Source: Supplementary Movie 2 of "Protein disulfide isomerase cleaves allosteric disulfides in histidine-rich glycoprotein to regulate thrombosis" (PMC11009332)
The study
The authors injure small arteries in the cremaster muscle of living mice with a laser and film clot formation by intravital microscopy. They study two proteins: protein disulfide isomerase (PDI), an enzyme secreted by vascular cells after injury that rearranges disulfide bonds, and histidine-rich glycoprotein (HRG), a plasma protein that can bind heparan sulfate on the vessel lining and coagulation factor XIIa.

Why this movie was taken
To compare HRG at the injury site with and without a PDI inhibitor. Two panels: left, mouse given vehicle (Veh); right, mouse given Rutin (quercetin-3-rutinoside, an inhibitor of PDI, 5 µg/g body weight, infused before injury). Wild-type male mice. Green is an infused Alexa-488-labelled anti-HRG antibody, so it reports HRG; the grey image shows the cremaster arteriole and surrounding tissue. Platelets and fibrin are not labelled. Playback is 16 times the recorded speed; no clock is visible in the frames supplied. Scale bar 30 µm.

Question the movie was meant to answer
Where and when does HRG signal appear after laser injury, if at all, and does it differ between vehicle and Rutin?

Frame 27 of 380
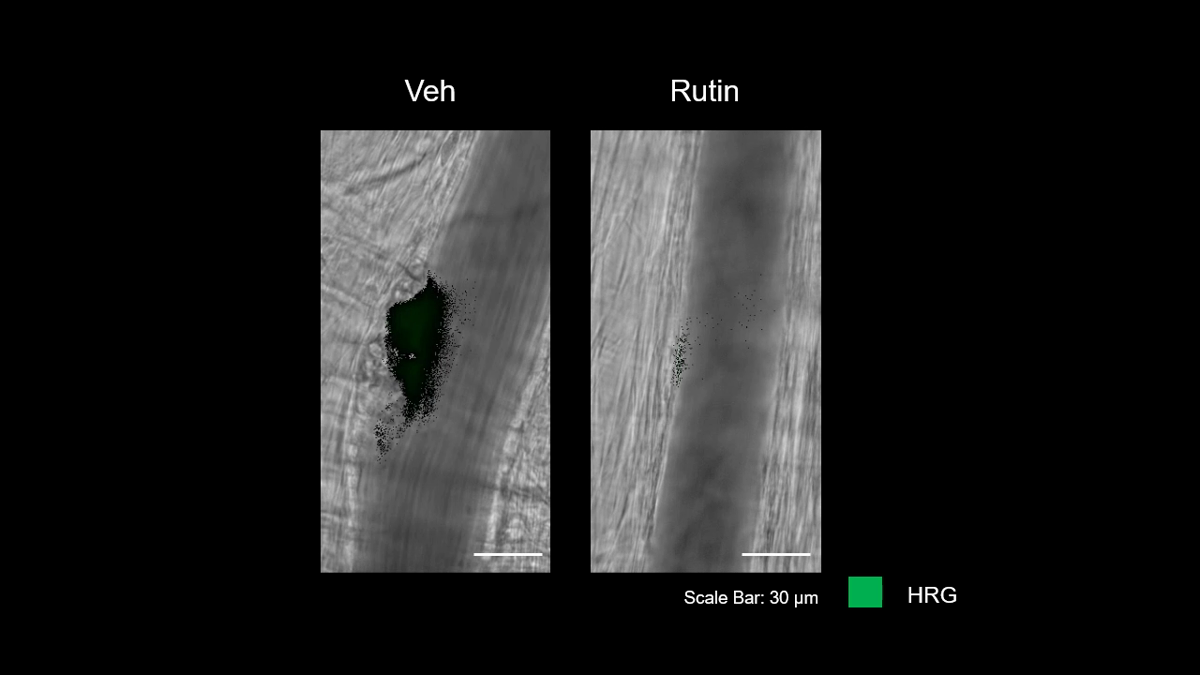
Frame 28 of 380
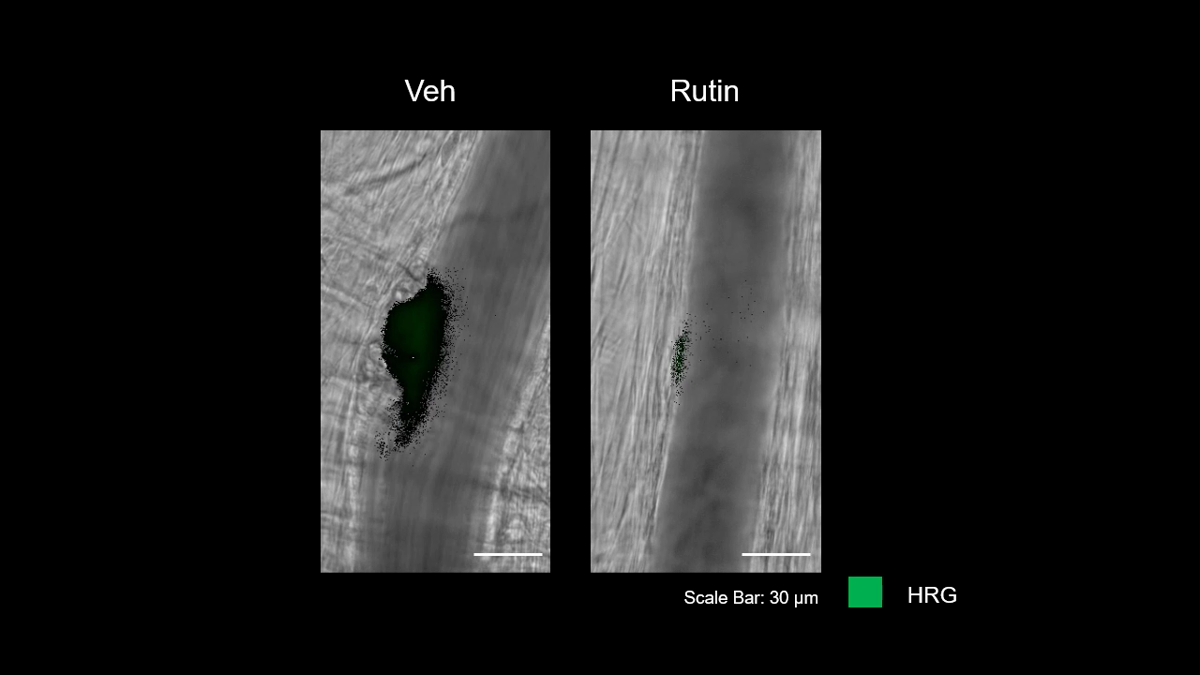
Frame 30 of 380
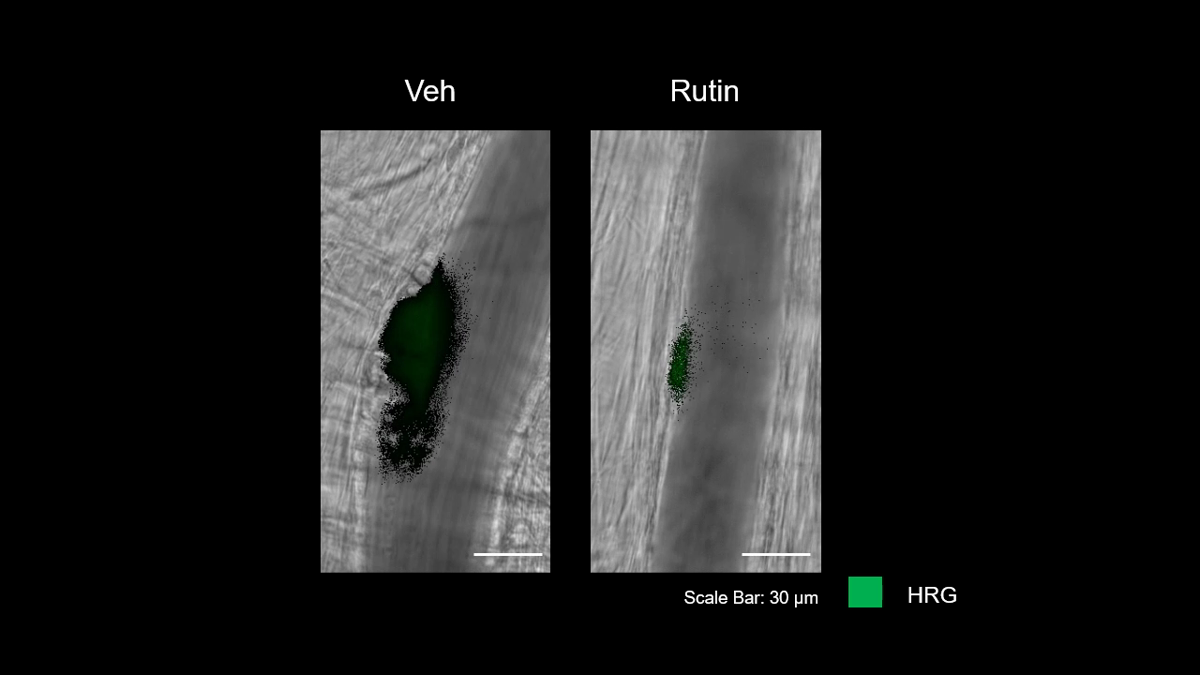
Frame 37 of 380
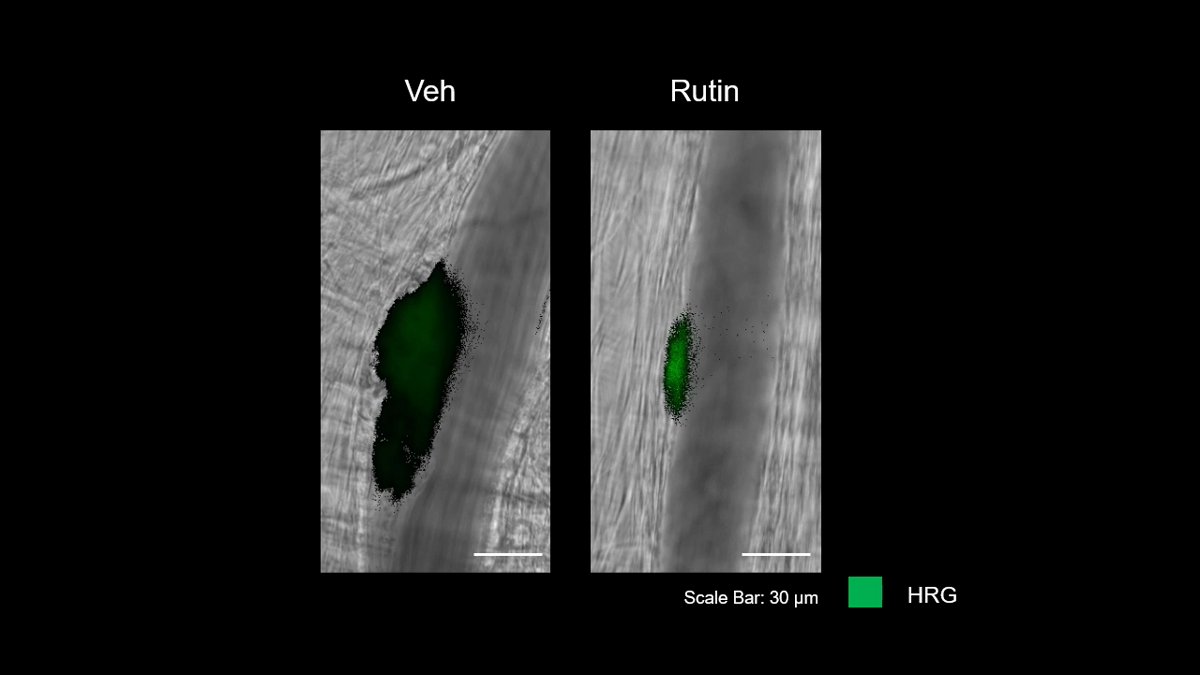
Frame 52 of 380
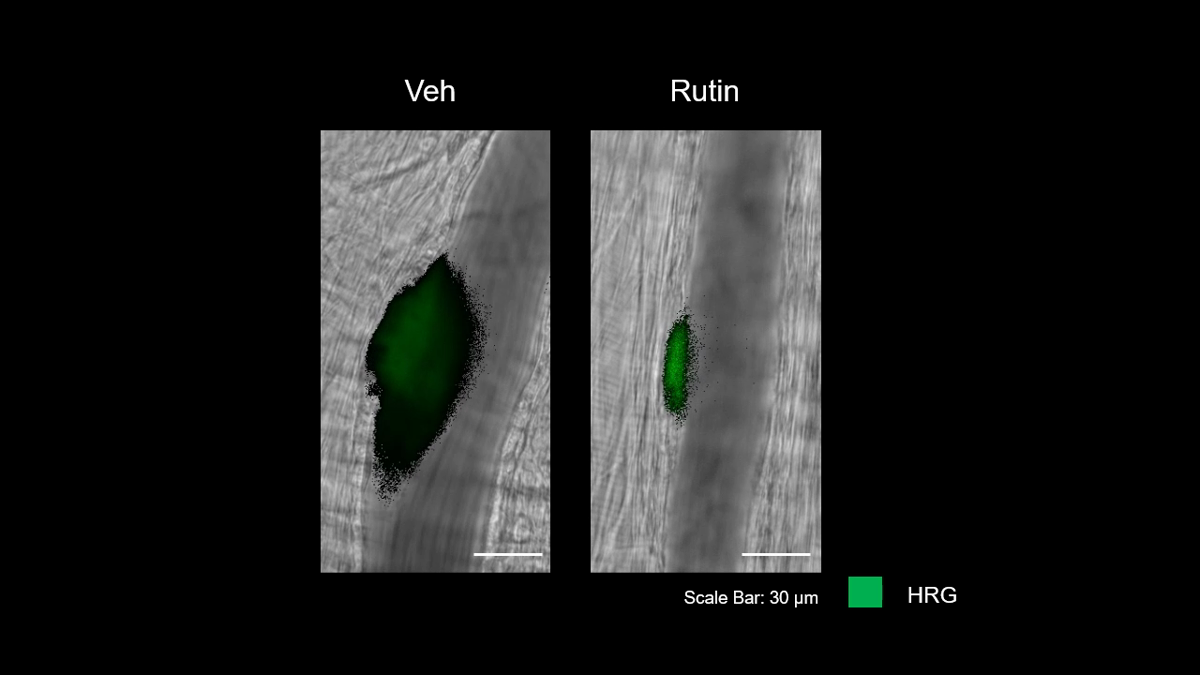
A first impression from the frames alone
HRG-positive specks line the facing wall while the core is still dim, which core glow alone explains poorly. At frames 37 and 44, near-threshold signal lies in a thin line roughly 25 µm long along the uninjured wall, with almost none in the lumen between it and the deposit. At frame 52 only a trace is left. The core is then at only a fraction of its final brightness. Between about frames 55 and 152 the core becomes much brighter, yet no comparable line is present in the sampled frames, apart from small patches. The early line also lies farther along the wall than the one that recurs from about frame 184. The notes explained facing-wall signal mainly as core light scattered at a fixed surface, but that should scale with core brightness and return to the same place. A brief pulse of HRG binding fits better: activated endothelium opposite the lesion could expose heparan sulfate or other ligands, or hold a few platelets, and then lose them. Endothelial activation can spread beyond a focal injury; that it did so here is inference. Focus on that wall may still decide when the line is visible.

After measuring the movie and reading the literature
Faint opposite-wall line comes and goes near threshold
A faint line of the antibody label for the blood protein HRG shows briefly on the artery wall opposite a laser wound, but in the two other HRG-labelled vessels where that wall lights up the signal persists, so the brief flash is more likely a display-threshold and focus effect than short-lived binding.

What cannot be tested comes first: the movies are thresholded overlays, without raw intensity, an endothelial label or focus stacks, so the cause of the line is open.

The line itself is there. In the vehicle arteriole, injured at frame 24, a thin row of specks appears on the wall across the stream at frame 34, peaks at frame 40 with 78 pixels and is nearly gone after frame 50. The same detector finds none in 23 frames before injury. The deposit meanwhile brightens about fourfold in total by the end. A fixed share of deposit glow cannot explain this alone: the estimated halo at that spot rises from 16 to 57 between frames 40 and 150 while specks fall from 78 to 2. The first reader was right on that. On place it was partly wrong, since the lower half of the line lights again after frame 200.

Does such a pulse recur? Three of four anti-HRG panels carry facing-wall signal, but only this one shows appearance and loss. Under eptifibatide, which limits platelet build-up, the strip peaks at frames 31-36, dims at 46-60 when the deposit also dims, rebounds at 111-150 and stays visible to frame 375. I had first read this as a second pulse; that came from vessel drift in a check and is withdrawn. In the Movie 1 vehicle panel, facing-region signal rises with the deposit. Two of four panels also show specks on or near that wall before injury, most clearly the eptifibatide wall at frames 2, 8 and 11-14; these are colourless, so their channel is unknown.

The best reading, about 60%, is a faint but lasting wall signal near the display cut-off, seen only when conditions lift it. Changing wall appearance fits across frames 34-100, with a biased test; but within the burst neither sharpness nor wall match follows the specks, and this vessel has no specks before injury. Focus as the switch is inferred. Brief HRG binding keeps about 18%; heparan sulfate exposure or endothelial activation is untested.

The source figures already picture lasting far-wall HRG in three vessels (Fig 4a vehicle and eptifibatide; Fig S7a vehicle) and none in the IgG vessel, without comment in the passages read. Fig 5c does not show the early line, and Fig 8 has no images of HRG in vessels. The nearest other opened paper, PMC5321760, shows vitronectin on endothelium soon after injury. What is left as new is one short line in one vessel.

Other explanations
1) Brief genuine HRG binding to facing endothelium, then loss: about 18%. For: the line goes while the core brightens; facing-wall green occurs with anti-HRG and not in the one IgG vessel; Epti shows an early peak while the core changes far less. Against: pulse with loss in only 1 of 4 anti-HRG panels; persistence in the other two positive panels; pre-injury specks in 2 of 4; no endothelial label.
2) Core light scattered in a fixed proportion at a fixed wall: about 8% alone. Against: a 1/r² halo estimate at the line rises 16, 27, 57 at frames 40, 90, 150 while specks go 78, 0, 2. For: in Movie 1 Veh facing-region and core green rise together, and late wall patches in Movie 2 bridge to the deposit.
3) Transient platelets or fragments on the facing wall: about 10%. For: Movie 1 Veh shows a red strip there at frames 36-42. Against: platelets unlabelled in Movie 2; the Epti strip is green without visible red.
4) Compression or tissue texture: about 4%. Against: the same detector gives 0 px in 23 pre-injury frames.

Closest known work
PMC11009332 (source, opened): same antibody and model, and lasting facing-wall HRG signal already visible in its figures. What remains as new is only the roughly 20-frame early line in one vessel, whose cause is untested. PMC5321760 (opened by keyword): vitronectin, another PDI substrate, seen by confocal imaging from 10 s after laser injury and described as accumulating on endothelium; different protein, and the returned passages do not address the opposite wall. Not opened, openings only: PMC10231993 and its commentary PMC10231982 (endothelial phosphatidylserine exposure supporting fibrin); PMC13738708 (endothelial calcium wave ending about 197 µm from a laser wound), a possible route for spread; PMC6148461 (zinc and HRG neutralising glycosaminoglycans). Five searches returned no report of a brief HRG pulse on the opposite wall.

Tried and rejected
My earlier claim that the Epti wall signal repeats the pulse and falls to zero is withdrawn: the fixed band of a check lost the wall as the vessel drifted left (zeros from frame 151). The wider band of a check and zooms of a check show rebound and persistence. Fixed-share halo rejected as sole cause. Sharpness as a frame-by-frame switch not supported. Absolute threshold under-counted; black top-hat counted texture; a local-median ratio was used. A check returned no output; a check crop missed the wall. A check totals include labels and borders, and the Rutin box of a check (mean 4.6 px before frame 27, 10.6 in 27-60 with a maximum of 76, 0.7 later) could not separate wall from other dark pixels; neither is used as a wall count.

